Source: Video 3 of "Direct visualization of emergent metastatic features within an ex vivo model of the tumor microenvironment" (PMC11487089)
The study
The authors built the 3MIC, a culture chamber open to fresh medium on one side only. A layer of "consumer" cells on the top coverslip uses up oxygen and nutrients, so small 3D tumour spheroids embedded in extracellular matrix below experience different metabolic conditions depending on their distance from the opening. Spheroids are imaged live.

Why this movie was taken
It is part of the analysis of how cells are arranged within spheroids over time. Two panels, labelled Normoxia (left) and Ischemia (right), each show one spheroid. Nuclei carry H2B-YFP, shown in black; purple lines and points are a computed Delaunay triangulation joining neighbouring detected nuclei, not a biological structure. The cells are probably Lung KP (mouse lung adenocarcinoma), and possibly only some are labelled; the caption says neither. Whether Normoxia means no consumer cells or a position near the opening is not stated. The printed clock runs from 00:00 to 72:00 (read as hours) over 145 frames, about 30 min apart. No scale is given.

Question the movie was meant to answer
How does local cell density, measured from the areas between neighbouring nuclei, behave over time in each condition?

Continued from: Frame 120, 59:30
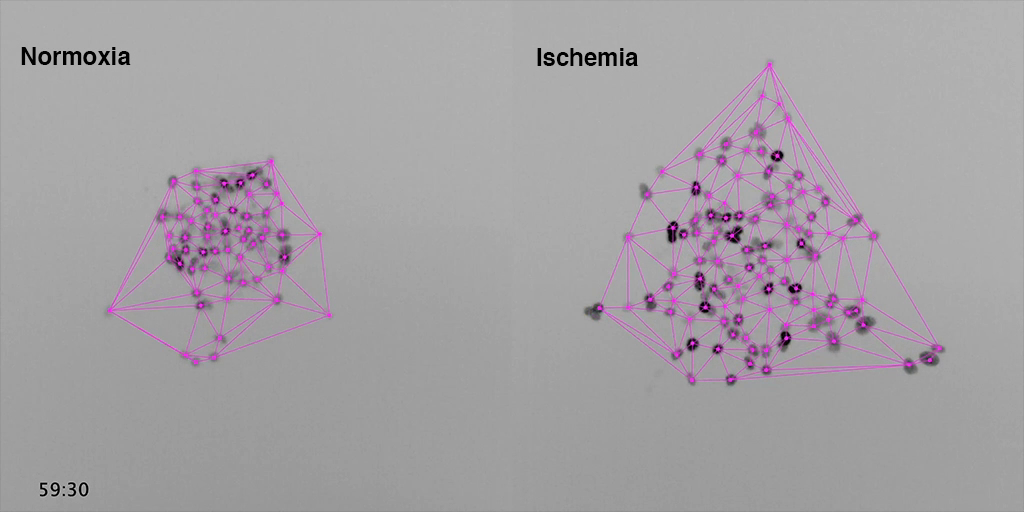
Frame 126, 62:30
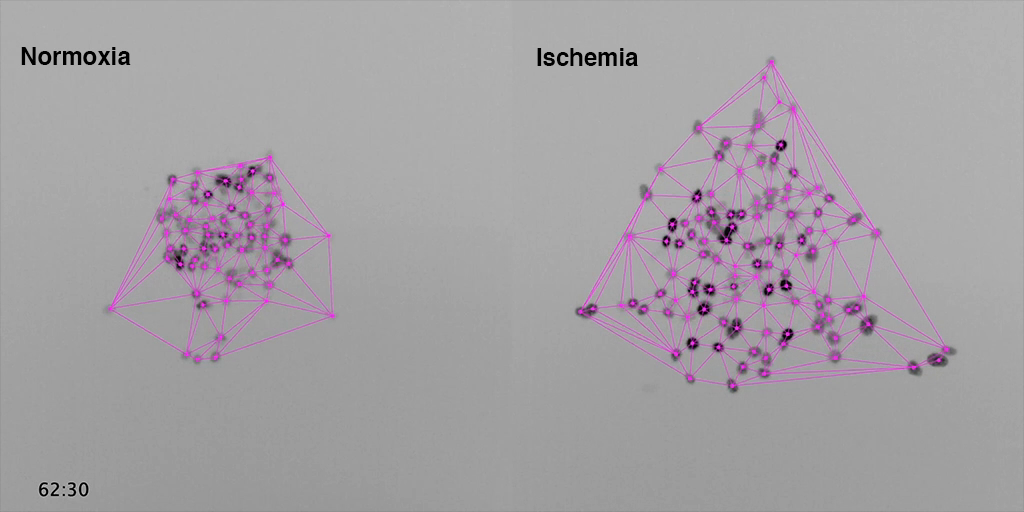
The ischemic file stops withdrawing and turns outward again, so its retreat was a reversible switch rather than a lasting collapse of that front. The nucleus that had retreated and rounded creeps forward about one nuclear diameter after 60:30 and becomes drawn out again, as if re-entering tight matrix or regaining traction. The faint cell in the vacated track closes on the nearly fixed lead cell, mostly by 60:30. The strongly labelled nucleus also keeps advancing. An open track probably lets cells move both ways.

Beside this front, a margin cell steps out two to three nuclear diameters, mainly between 60:00 and 61:00, then slows. On the opposite flanks, the outer cells gain only modestly, with followers moving up behind one pair.

The two overlapping margin nuclei separate by 60:00, again consistent with transient contact. An elongated, dense body nucleus resolves into two by 61:30; division and overlap remain possible.

The normoxic body stays compact. One outlying cell edges farther out, and its missed detection at 61:00 leaves a faint trace, so it did not retract.

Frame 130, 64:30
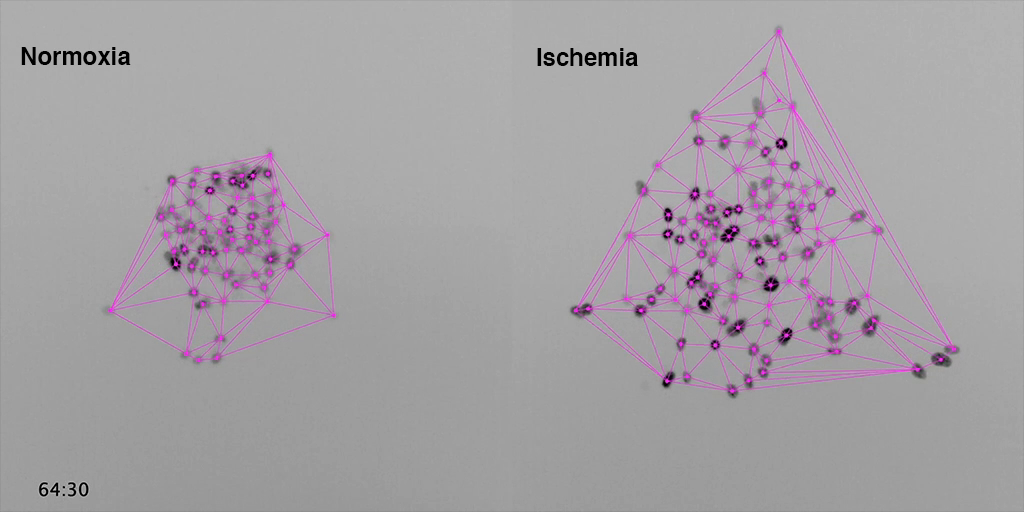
The ischemic file now resumes true invasion, because the lead cell that had stayed nearly fixed breaks outward. It advances about two to three nuclear diameters, almost all after 63:30, while the faint cell behind it stays put and the gap reopens. A pause followed by fast movement suggests that the leader regained grip or opened resistant matrix, without being pushed by that follower. The drawn-out nucleus farther back also creeps forward. Beside this front, a nucleus moves up behind the margin cell that recently stepped out, fastest after 64:00.

On another margin, a strongly labelled nucleus migrates outward from 63:00, passes a fainter edge nucleus and becomes outermost by 64:30. The fainter one slips slightly inward, so cells trade places at the border too. In the body, two strongly labelled nuclei touch by 63:00 and appear as one dense signal by 64:30; overlap in projection is likelier than fusion.

The normoxic body stays compact, its outlying cells almost stationary.

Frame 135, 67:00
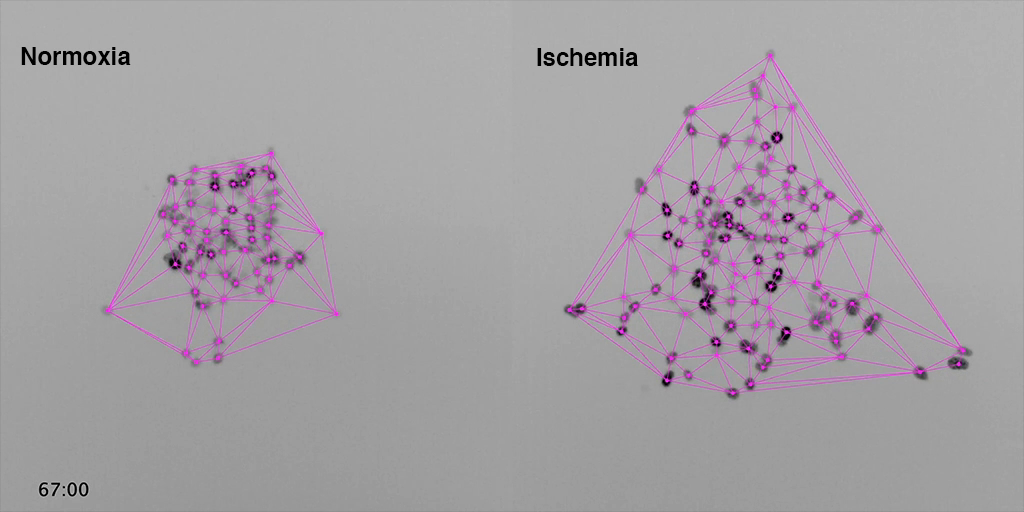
The ischemic lead cell loses most of its recent gain, slipping back about two nuclear diameters in small steps after 65:00. The faint cell behind it barely moves, while the drawn-out nucleus farther back creeps outward, so the front compresses. My earlier reading that this tip had resumed true invasion was too strong: its breakout was transient, probably because its grip did not hold. The gradual return favours backward crawling or slow contraction over recoil.

On the first leader's flank, the second cell advances by just over one nuclear diameter and draws about level with the foremost, leaving the third behind. The remote point detected only at 65:00 has no visible nucleus, so no cell escaped.

In the body, one dense signal resolves into two nuclei at 65:30, merges by 66:30, then separates along another axis by 67:00. Cells sliding past each other explain this better than fusion or division. Another elongated signal splits progressively; division remains possible there.

The normoxic cluster stays compact and nearly static.

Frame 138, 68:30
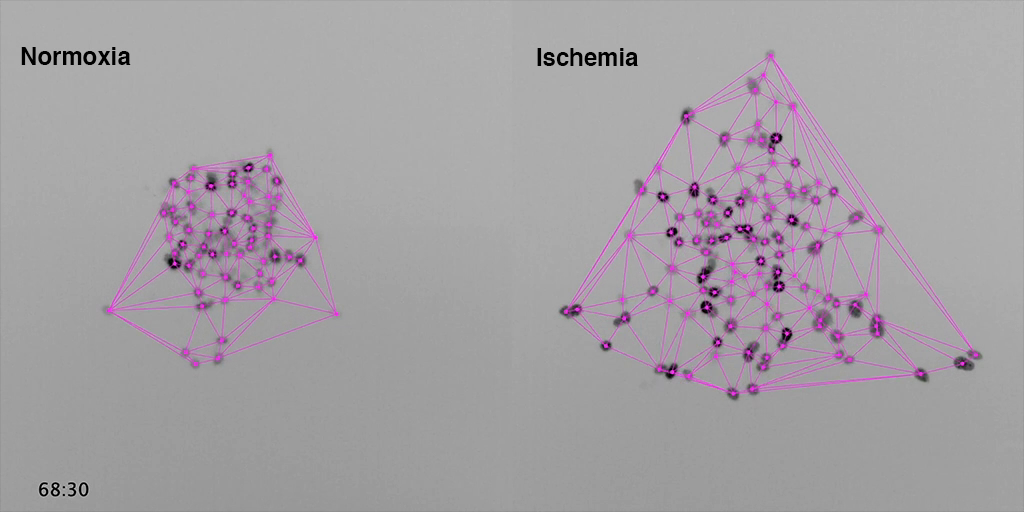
The ischemic spheroid keeps invading on several flanks, while its main file holds. On the first leader's flank, the foremost cell pulls ahead again, about half a nuclear diameter beyond the partner that had drawn level, mostly before 68:00. Both move outward, so the two take turns stepping without a clear change of leader. On the opposite side, a strongly labelled nucleus migrates steadily outward by about two diameters, while two fainter nuclei behind it draw together.

Beside the file, the follower catches up with the margin cell, which slips back slightly, and they overlap by 68:30, as if meeting in one track. The file's lead cell stays put, so its slip has stopped. At another border, a fainter nucleus passes outward as its strongly labelled neighbour moves inward. Two body nuclei merge at 68:00 and separate again, favouring transient overlap over division.

The normoxic body stays compact; one outlier slips inward slightly.

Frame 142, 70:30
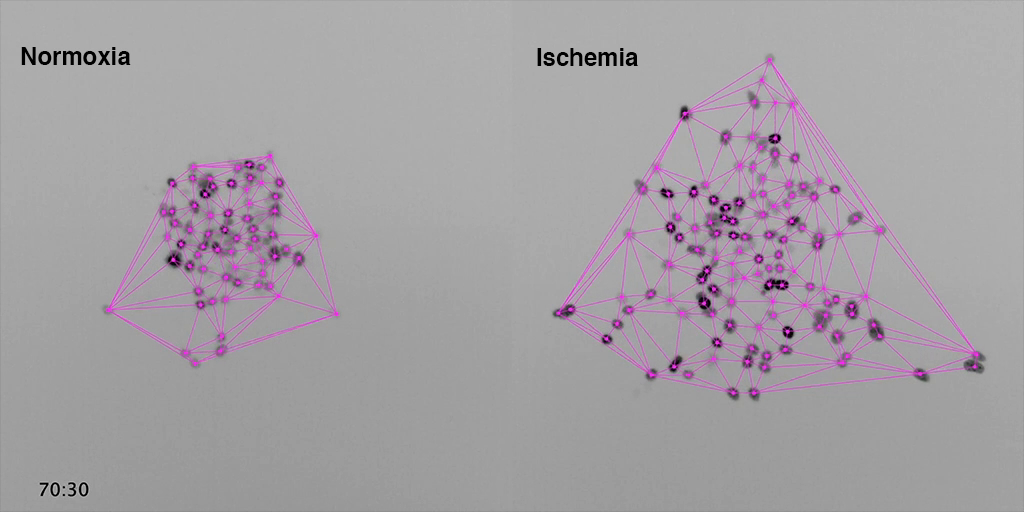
The ischemic file is withdrawing again while cells on the opposite flanks keep their ground or advance. The drawn-out nucleus behind the tip moves back more than one nuclear diameter, fastest after 70:00, whereas the tip slips only slightly. The speed again suits backward crawling or slow contraction, and the reversal shows that its traction remains unstable.

On the first leader's flank, the partner that had been left behind draws level with the foremost cell again while the third stays put, so the two keep alternating steps. The opposite pair creeps outward. At another border, a fainter nucleus keeps moving out and its strongly labelled neighbour moves inward, leaving a gap.

In the body, two dense nuclei converge by 69:30, then lie side by side across their original axis. Cells turning around each other explain this better than division. Another closely spaced pair travels together, so some neighbours may stay attached.

The normoxic body stays compact, its outliers almost stationary.

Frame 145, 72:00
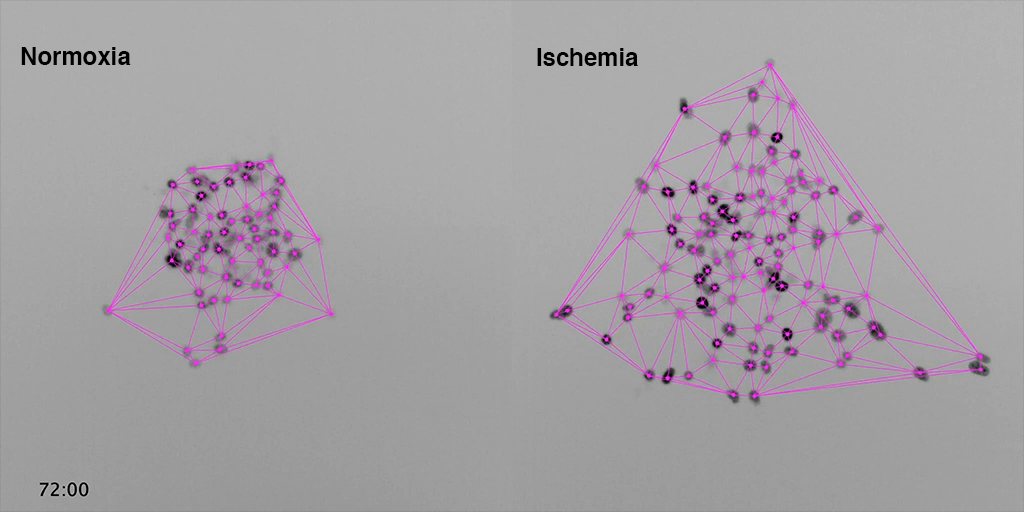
The ischemic spheroid ends the movie dispersed but still moving, with its cells advancing, retreating and exchanging neighbours. The drawn-out file nucleus recovers about half a nuclear diameter and looks rounder, while the tip slips inward, so the latest withdrawal has already stopped for one of them. Behind them, two fainter nuclei converge and overlap. At another border, a strongly labelled nucleus migrates steadily outward until it sits among the edge nuclei. By contrast, a trailing cell behind the opposite pair moves back beside its neighbour. In the body, two dense nuclei stay close but tilt their shared axis after 71:00, again suggesting cells turning around each other.

The normoxic body stays compact; one outlier slips slightly inward after 71:00. Over 72 hours, nuclear spacing has therefore widened through the ischemic body, whereas large normoxic triangles mostly mark a few outliers. Intermittent migration with weaker cohesion best explains this, with probable division adding cells. One spheroid per condition cannot show which metabolic signal drives it.

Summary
Tumour spheroids hold their shape through cell–cell adhesion, while traction on the matrix lets cells leave and division adds cells. H2B-YFP reports only nuclear positions, so adhesion and traction are inferred here. Both spheroids start compact, with about thirty detected nuclei. The normoxic one expands modestly by 09:00 without clear loosening, then keeps a compact body; a few cells move out, one decisively by 45:00. The ischemic one stays cohesive at first, releases single cells from 10:30, and disperses on several sides by 27:00, while nuclei inside its body are still as closely spaced as at the start. The body itself loosens only after about 27:00. A further front opens from 28:00 and becomes a trailing file by 42:30. One follower runs about six nuclear diameters up that track between 48:30 and 51:00; cells there then retreat from about 53:00 to 59:00, advance again, and partly slip back after 65:00, while other flanks keep extending. A probable division at 36:00–37:00 suggests that proliferation can accompany invasion. By 72:00 the ischemic body is loosely spaced, with cells still exchanging neighbours. A delayed response to depletion fits this timing, but the movie does not test it.

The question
Partly answered. In ischemia, the median triangle area stays nearly flat to about 17:00, then roughly doubles by 64:30–72:00, although detected nuclei rise from about 28 to 120. Leaving out edge triangles and sparse outliers, the body's typical area is unchanged at 26:00 and about one and a half times its starting value at the end. Margin cells therefore leave first and the body loosens later, with spreading outpacing cell addition. In normoxia, detected nuclei roughly double, yet body spacing changes little overall; its large triangles mostly reach a few outliers, and a jump at about 17:00–27:00 coincides with defocused, missed nuclei. Close to the centre, the two differ much less by the end than they do farther out. Missed or overlapping nuclei, projection and possible unlabelled cells prevent true density measurement. In the same study's membrane-labelled and brightfield movies, ischemic spheroids send out strands but keep a continuous body, so separated nuclei here need not mean separated cells. One spheroid per condition cannot establish a general effect.

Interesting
1. Invasion reverses within one ischemic file (out 48:30–51:00, back 53:00–59:00, and again 65:00–67:00). Cells may lose grip, crawl back along opened tracks or be pulled by neighbours. The reversal is clear, its cause is not. Membrane and matrix labels with faster imaging could separate these; myosin inhibition or laser cutting would test pulling.

2. On the first leader's flank, opposite the probable division, a rear cell takes the lead around 40:00 and another draws level with it by 52:30, suggesting that leadership depends on position and traction. I am fairly confident of the overtaking, less of its meaning: in other collectively invading cancer cells, isolated leaders are phenotypically stable (PMC5437311). Multicolour lineage tracking and photoactivated Rac in followers could test it.

3. A cell at the ischemic front probably divides (36:00–37:00), so invasion need not exclude proliferation under presumed nutrient stress. Three bodies appear there, so an overlapping neighbour or abnormal segregation remains possible, and several other apparent splits were nuclei crossing and separating. In the same study's FUCCI movie, the share of nuclear signal that is geminin-positive reaches about a third in the well-nurtured spheroid but stays low in the ischemic one, so such divisions may be uncommon. A cell-cycle reporter with 3D tracking, alongside a hypoxia reporter, would show whether invading cells cycle as often as those in the body.

